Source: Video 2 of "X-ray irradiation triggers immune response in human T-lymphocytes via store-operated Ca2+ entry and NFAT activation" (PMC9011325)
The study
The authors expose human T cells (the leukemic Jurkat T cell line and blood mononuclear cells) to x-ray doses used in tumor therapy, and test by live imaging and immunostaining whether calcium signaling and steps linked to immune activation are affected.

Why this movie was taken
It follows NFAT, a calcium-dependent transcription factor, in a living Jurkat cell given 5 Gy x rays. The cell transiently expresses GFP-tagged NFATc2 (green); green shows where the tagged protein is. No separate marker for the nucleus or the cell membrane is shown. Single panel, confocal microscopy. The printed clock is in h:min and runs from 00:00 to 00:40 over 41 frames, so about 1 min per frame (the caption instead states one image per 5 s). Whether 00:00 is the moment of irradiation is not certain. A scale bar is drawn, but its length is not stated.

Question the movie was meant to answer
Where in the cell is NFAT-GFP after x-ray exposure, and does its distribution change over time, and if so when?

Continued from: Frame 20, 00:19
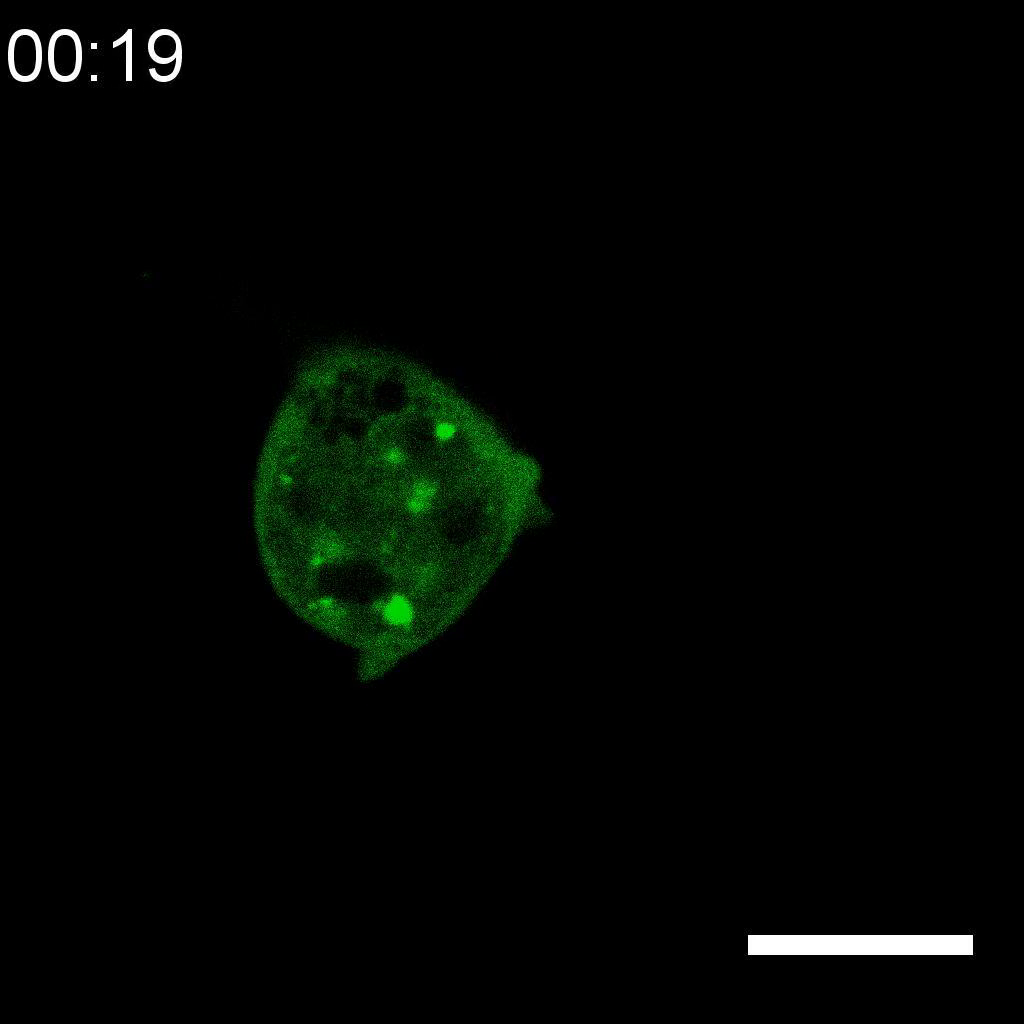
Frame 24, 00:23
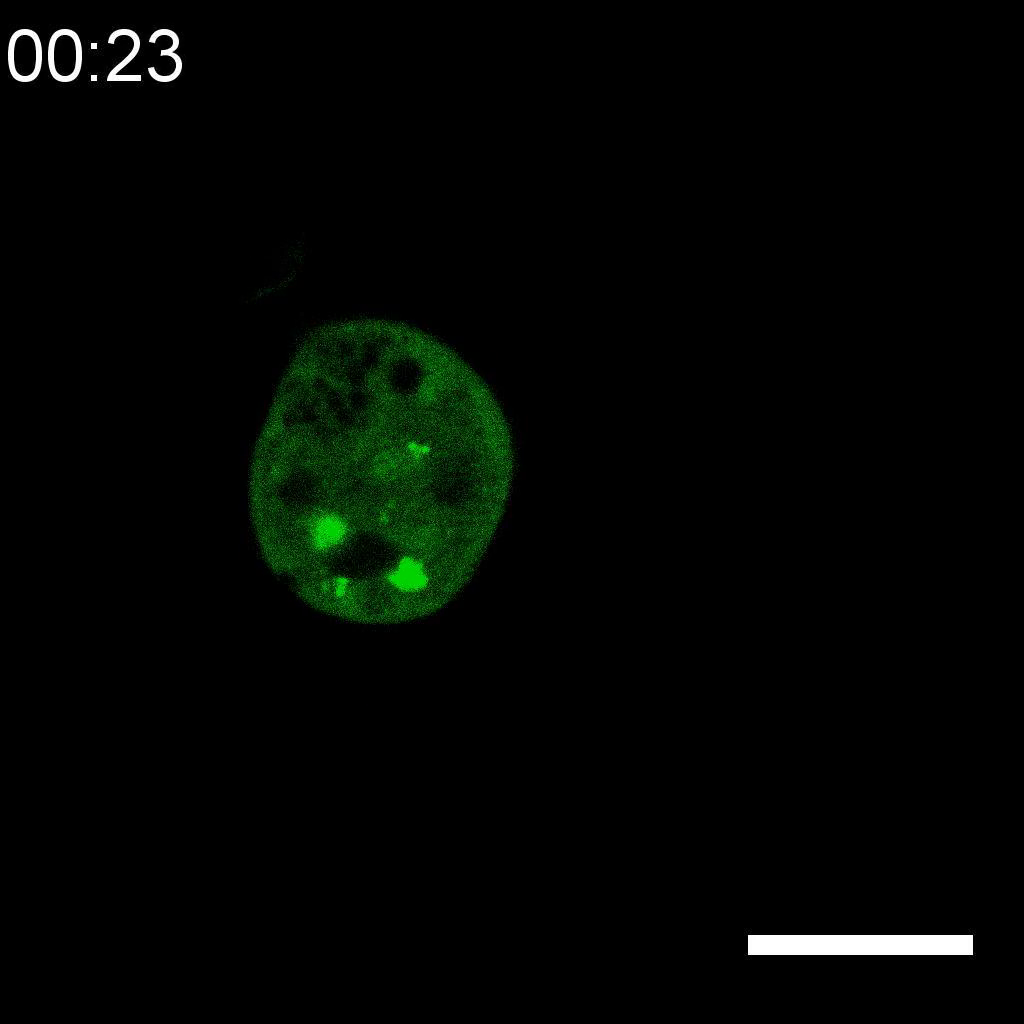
NFATc2 is now spread almost evenly between rim and nucleoplasm, which strengthens the case for import after sustained calcineurin activity. By 00:23 only a weak rim remains, and the three presumed nucleoli stand out as dark areas in the filled nucleus.

NFAT-GFP is also concentrating into fewer, larger foci. The basal focus enlarges and becomes lobed, and the loose patch across the lower nucleolus condenses from 00:21 into a second bright body; its apparent fading at 00:19 was therefore temporary. The upper focus fades at 00:22 and the central cluster shrinks, by dissolving or leaving the focal plane. Growth beside a nucleolus suggests nuclear assemblies, possibly on perinucleolar chromatin: human satellite repeats contain NFAT's GGAA core motif. Overexpression aggregates remain possible.

The cell loses its cap and spike, then extends a looped process low on the flank at 00:21 that becomes blunt and is gone by 00:23, so surface motility continues alongside NFAT relocation.

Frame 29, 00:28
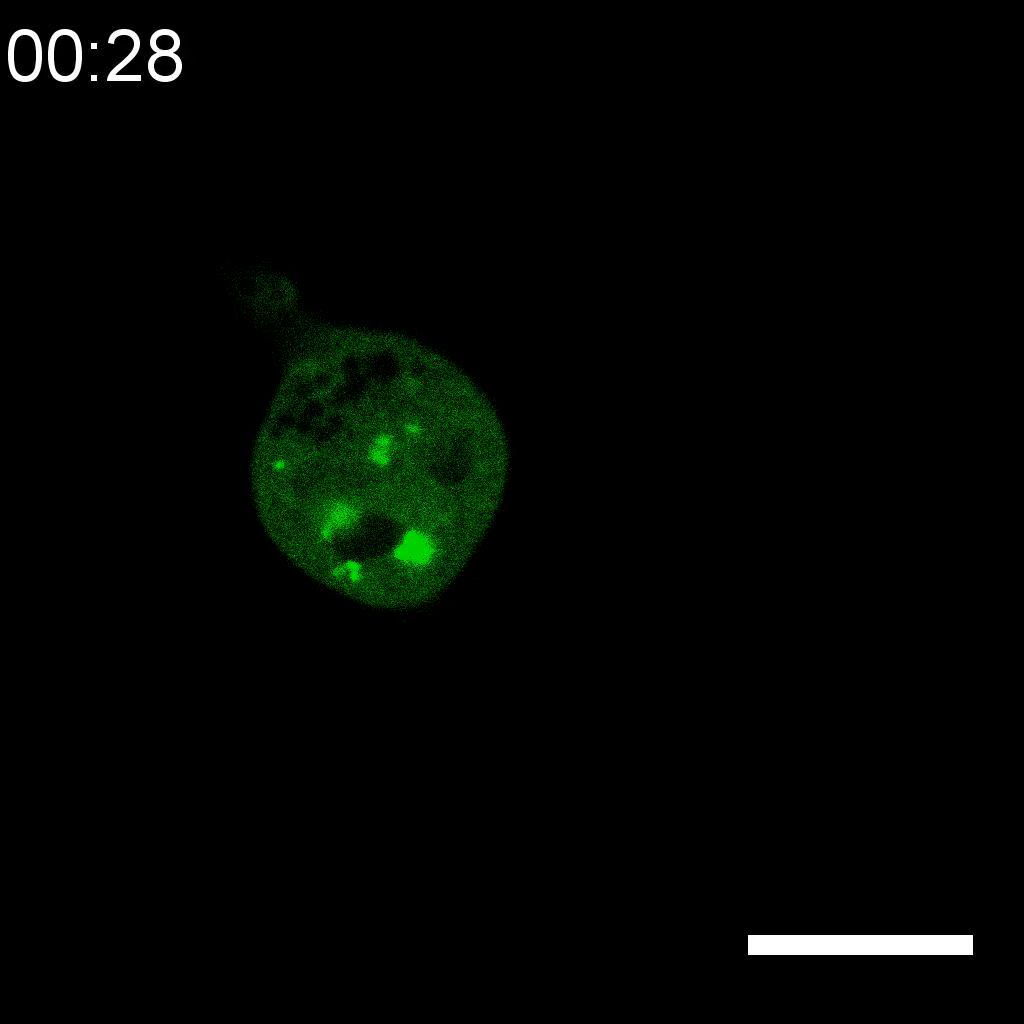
NFATc2 reaches and begins to pass an even distribution. The rim merges with the nucleoplasm by about 00:26, and by 00:28 the diffuse nuclear pool is already brighter than the cytoplasm between the vesicles and slightly brighter than the rim. Import has therefore probably kept ahead of export, as expected while calcineurin stays active.

Most foci also grow. The largest, a compact body beside the lower nucleolus, enlarges by about a quarter although it looks saturated, and the small curved focus below it gains too. Its partner across the nucleolus instead loosens and dims into a patch along the nucleolar edge. In the central cluster a diffuse patch at 00:23 brightens into the main body from 00:24, while the previously bright lobe shrinks to a small satellite. The focus near the upper nuclear edge, lost at 00:22, does not return at its place. A focus near the left flank, last seen faintly around 00:20, is bright again at 00:25 and persists. Growth around the nucleolus favours chromatin-bound assemblies, but aggregates remain possible.

The detached-looking piece off the vesicle-rich shoulder thickens into a faint knob, and a cytoplasmic neck joins it by 00:28, so it is probably a protrusion of this cell mostly out of plane.

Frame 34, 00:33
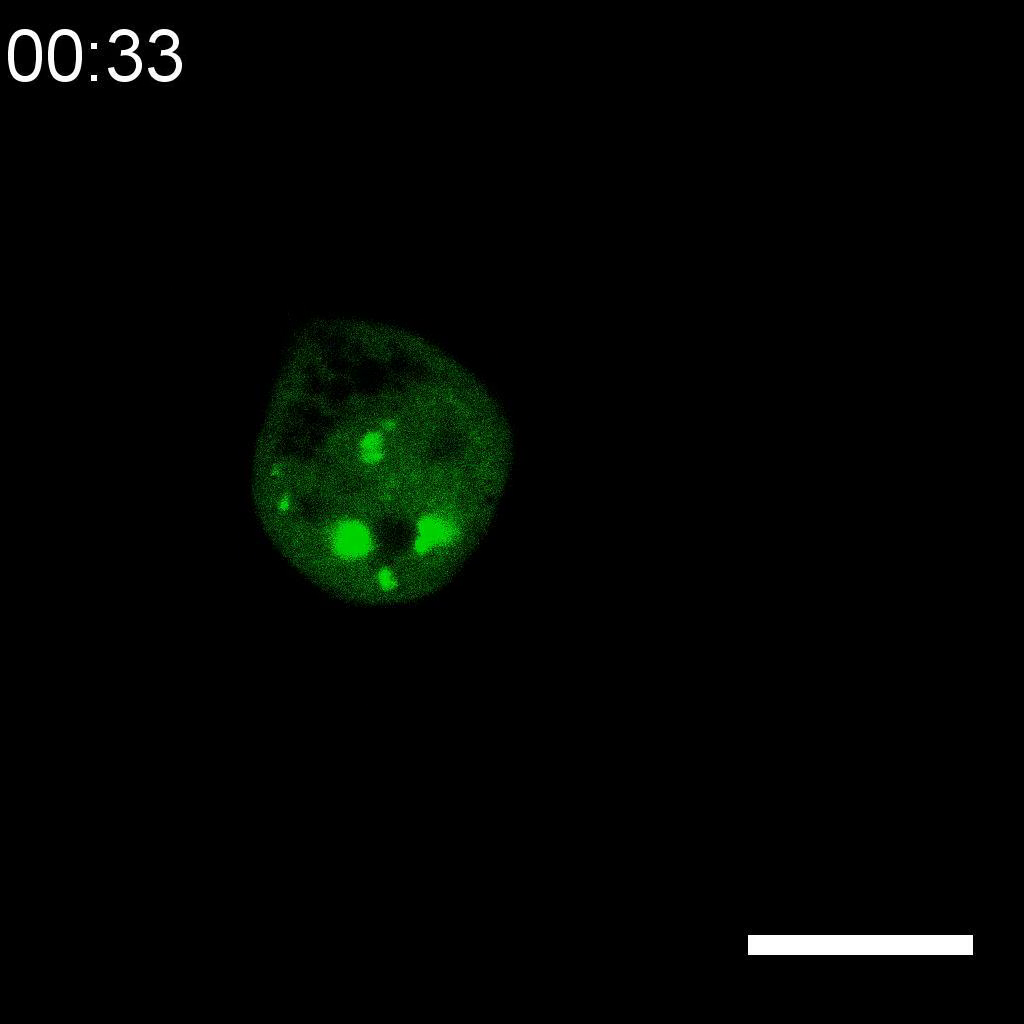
NFATc2 is shifting further into the nucleus. By 00:33 the nucleoplasm outshines both the vesicle-rich cytoplasm, which keeps dimming, and the flank rim, by about a third or more, which fits calcineurin-driven import outpacing export. Crowding by organelles that exclude the protein exaggerates the first contrast but not the second; only the lower rim still blends with the nucleus.

NFAT-GFP gathers again around the lower nucleolus. The loose patch on its edge is still diffuse at 00:30, becomes a compact body by 00:31 and rounds up to saturation by 00:33, when it matches the body opposite in size. That body also grows and becomes more lobed, and the curved focus below compacts. The dark nucleolar area between them narrows, so the nucleus has probably also turned or shifted through the focal plane; the abrupt gain need not all be new recruitment. Still, the foci keep their arrangement around the nucleolus, which favours nuclear assemblies, though aggregates remain possible. A second small focus, glimpsed at 00:27, is again beside the one near the left flank by 00:32.

The cell draws its shoulder knob in by 00:30, leaving a broad corner filled with vesicle-rich cytoplasm.

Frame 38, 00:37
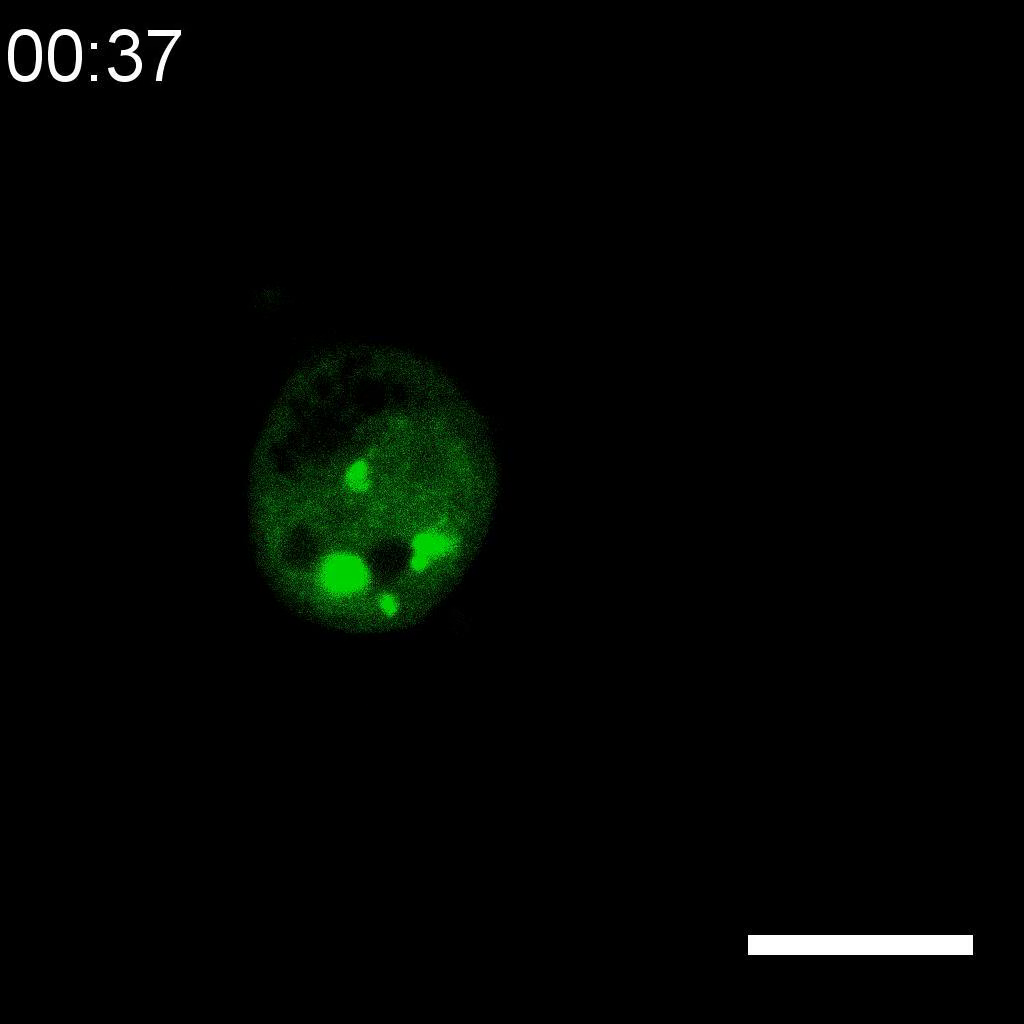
NFATc2 becomes clearly nuclear-biased, which suggests calcineurin activity still sustains import ahead of export. The nucleoplasm brightens a little more while the flank rim dims, so the nucleus goes from about one and a half times to about twice as bright as that rim, and by 00:37 the nuclear edge facing the vesicle-rich cytoplasm is easy to trace. Only the lower rim cannot be separated from the nucleus.

The main foci persist in the same arrangement around the lower nucleolus. The recently condensed body is now the largest and widens by about a third, probably by recruiting more NFAT-GFP, while the central one compacts from a double body into a single comma shape. Both flank foci last until 00:35, then one is gone by 00:36 and the other by 00:37. The presumed nucleolus beside them becomes larger and darker just then, while the one on the opposite side fades, so the nucleus has probably tilted, and the lost foci need not have dissolved.

The cell draws in its vesicle-filled corner by 00:34 and becomes oval. Faint patches appear off two sides from 00:35, probably tips of thin protrusions joined out of plane.

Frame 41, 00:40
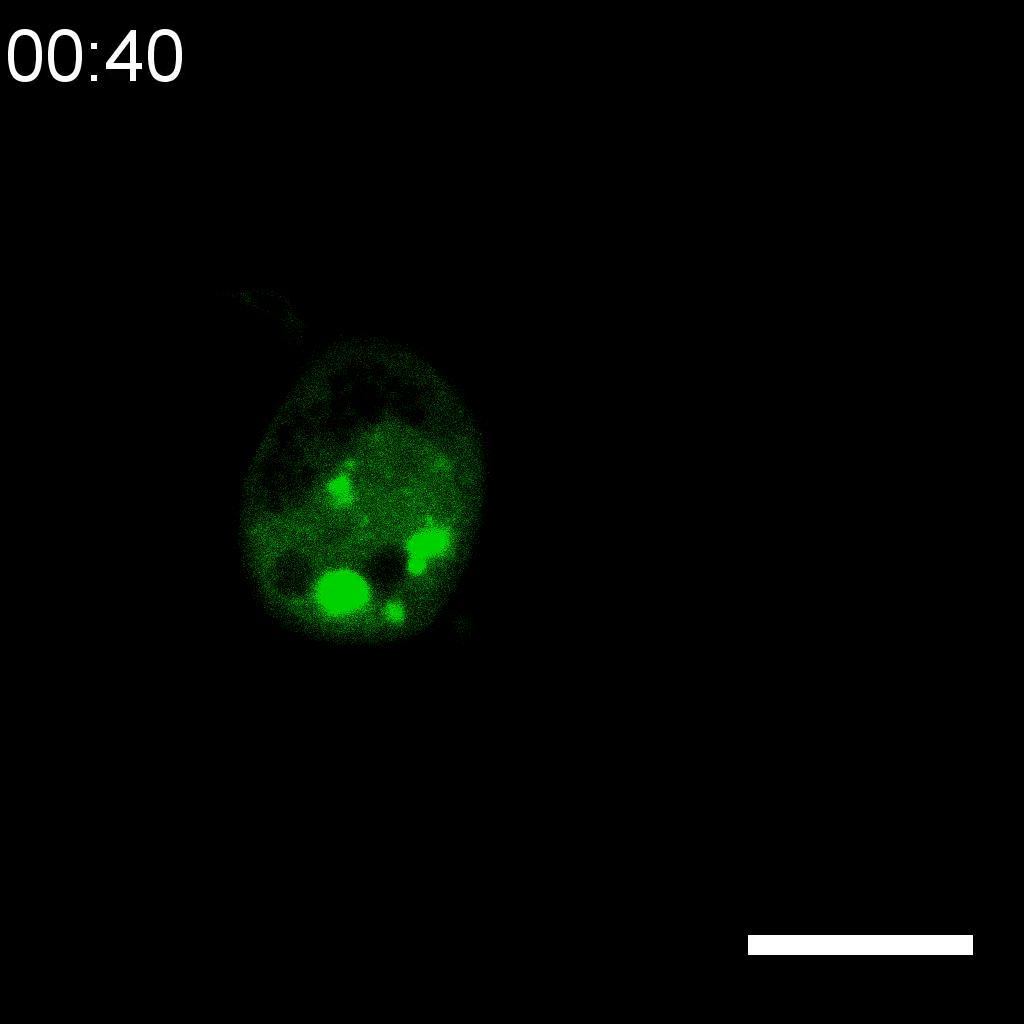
NFATc2 remains biased toward the nucleus at the end of the recording, with no sign of return to the cytosol, so calcineurin activity is probably still keeping import ahead of export. By 00:39–00:40 the nucleoplasm stands out from the dim vesicle-rich cytoplasm and, more clearly than before, from a dim rim along the upper flank. Vesicle crowding cannot explain that rim, so the case for true nuclear enrichment is stronger.

The main foci keep their places around the lower nucleolus. The largest broadens by 00:38 and then holds, the one opposite grows slightly, and the central one changes outline and again shows a small satellite at 00:40. This stability fits nuclear assemblies, though aggregates remain possible.

The cell elongates toward its vesicle-rich pole, where the faint patch becomes a small ring and then a looped thread nearly reaching the surface, supporting a thin protrusion.

Overall, nuclear NFAT rose gradually from within the first minutes, matched the cytosol at about 00:24–00:27 and exceeded it from about 00:28–00:30 to the end. This cell alone cannot show that x rays caused the shift.

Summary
In resting T cells, phosphorylated NFAT stays in the cytosol. Sustained calcium entry activates calcineurin, which dephosphorylates NFAT so that it can be imported, and kinases promote its export again. This Jurkat cell begins with NFATc2-GFP in its cytoplasmic rim and in a fold indenting a nearly empty presumed nucleus (00:00). The nucleoplasmic signal then climbs almost without pause: it is a trace by 00:03–00:04, about a quarter of the rim's brightness at 00:09, nearly half at 00:14 and two thirds at 00:19. A presumed nucleolus stays much darker throughout, so the rise is not just a veil of cytoplasm. The compartments are even at about 00:24–00:27. From about 00:28–00:30 the nucleoplasm exceeds the rim, reaching about twice its brightness by 00:37–00:40. A bright NFAT focus forms near the fold's base at 00:13–00:14, and large foci then grow around one presumed nucleolus. This course fits calcineurin-driven import slowly outpacing export, although neither calcium nor calcineurin was measured in this cell. In the companion calcium movie, other Jurkat cells given 5 Gy already flare within the first minutes of recording, so a calcium trigger is plausible. The cell keeps extending and retracting protrusions throughout, while its optical section shrinks by about a quarter between 00:18 and 00:28, through either a change of shape or of focal level.

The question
NFAT-GFP is cytosolic at 00:00, enters the nucleus gradually from the first minutes (unambiguous by 00:06–00:09), is even with the cytosol by about 00:24–00:27, and is nuclear-biased from about 00:28–00:30 to the end (00:40), with no return. The movie therefore answers where and when for this cell. There is no sharp onset to date: the rise is already under way in the earliest minutes, and section changes and the lack of a nuclear marker blur its start. Bleaching cannot explain it, because the nucleus gains signal in absolute terms. Whether x rays caused the shift is not answered: neither movie has unirradiated cells or a calcineurin-inhibited control, and the delay from irradiation is unknown if 00:00 is not the exposure.

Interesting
1. NFAT gathers into foci around a presumed nucleolus, first seen before the diffuse pool evens out, and their share of the cell's signal rises from about a tenth at 00:19–00:23 to a third by 00:38, a minimum because they look saturated. They could be chromatin-bound assemblies, perhaps on satellite repeats, which are rich in the GGAA motif that NFAT also recognises (GGAA-rich satellites: PMC11060741), or overexpression aggregates. I am moderately confident they are nuclear, but unsure what they are. DNA and nucleolar markers, photobleaching recovery, a DNA-binding mutant and staining of endogenous NFAT would test this.

2. The cell's total signal in this section falls by about 40%, but nearly all of that loss is before 00:28; afterwards the total is steady while the rim still dims and the nucleoplasm and foci brighten. The late change therefore looks like transfer of NFAT out of the cytosol, whereas the early loss may be bleaching, focus drift or the smaller section. Confidence is moderate for transfer and low for the cause of the early loss. Unsaturated z-stacks with a co-expressed inert fluorescent protein would separate these possibilities.

3. The NFAT-rich nuclear fold fades as the first focus forms near its base. The nucleus may be losing its fold, or simply turning; alternatively, a deep fold could offer a short import route. Confidence is low. Imaging a lamina marker with NFAT in three dimensions would show whether the fold persists and whether import or foci begin beside it.

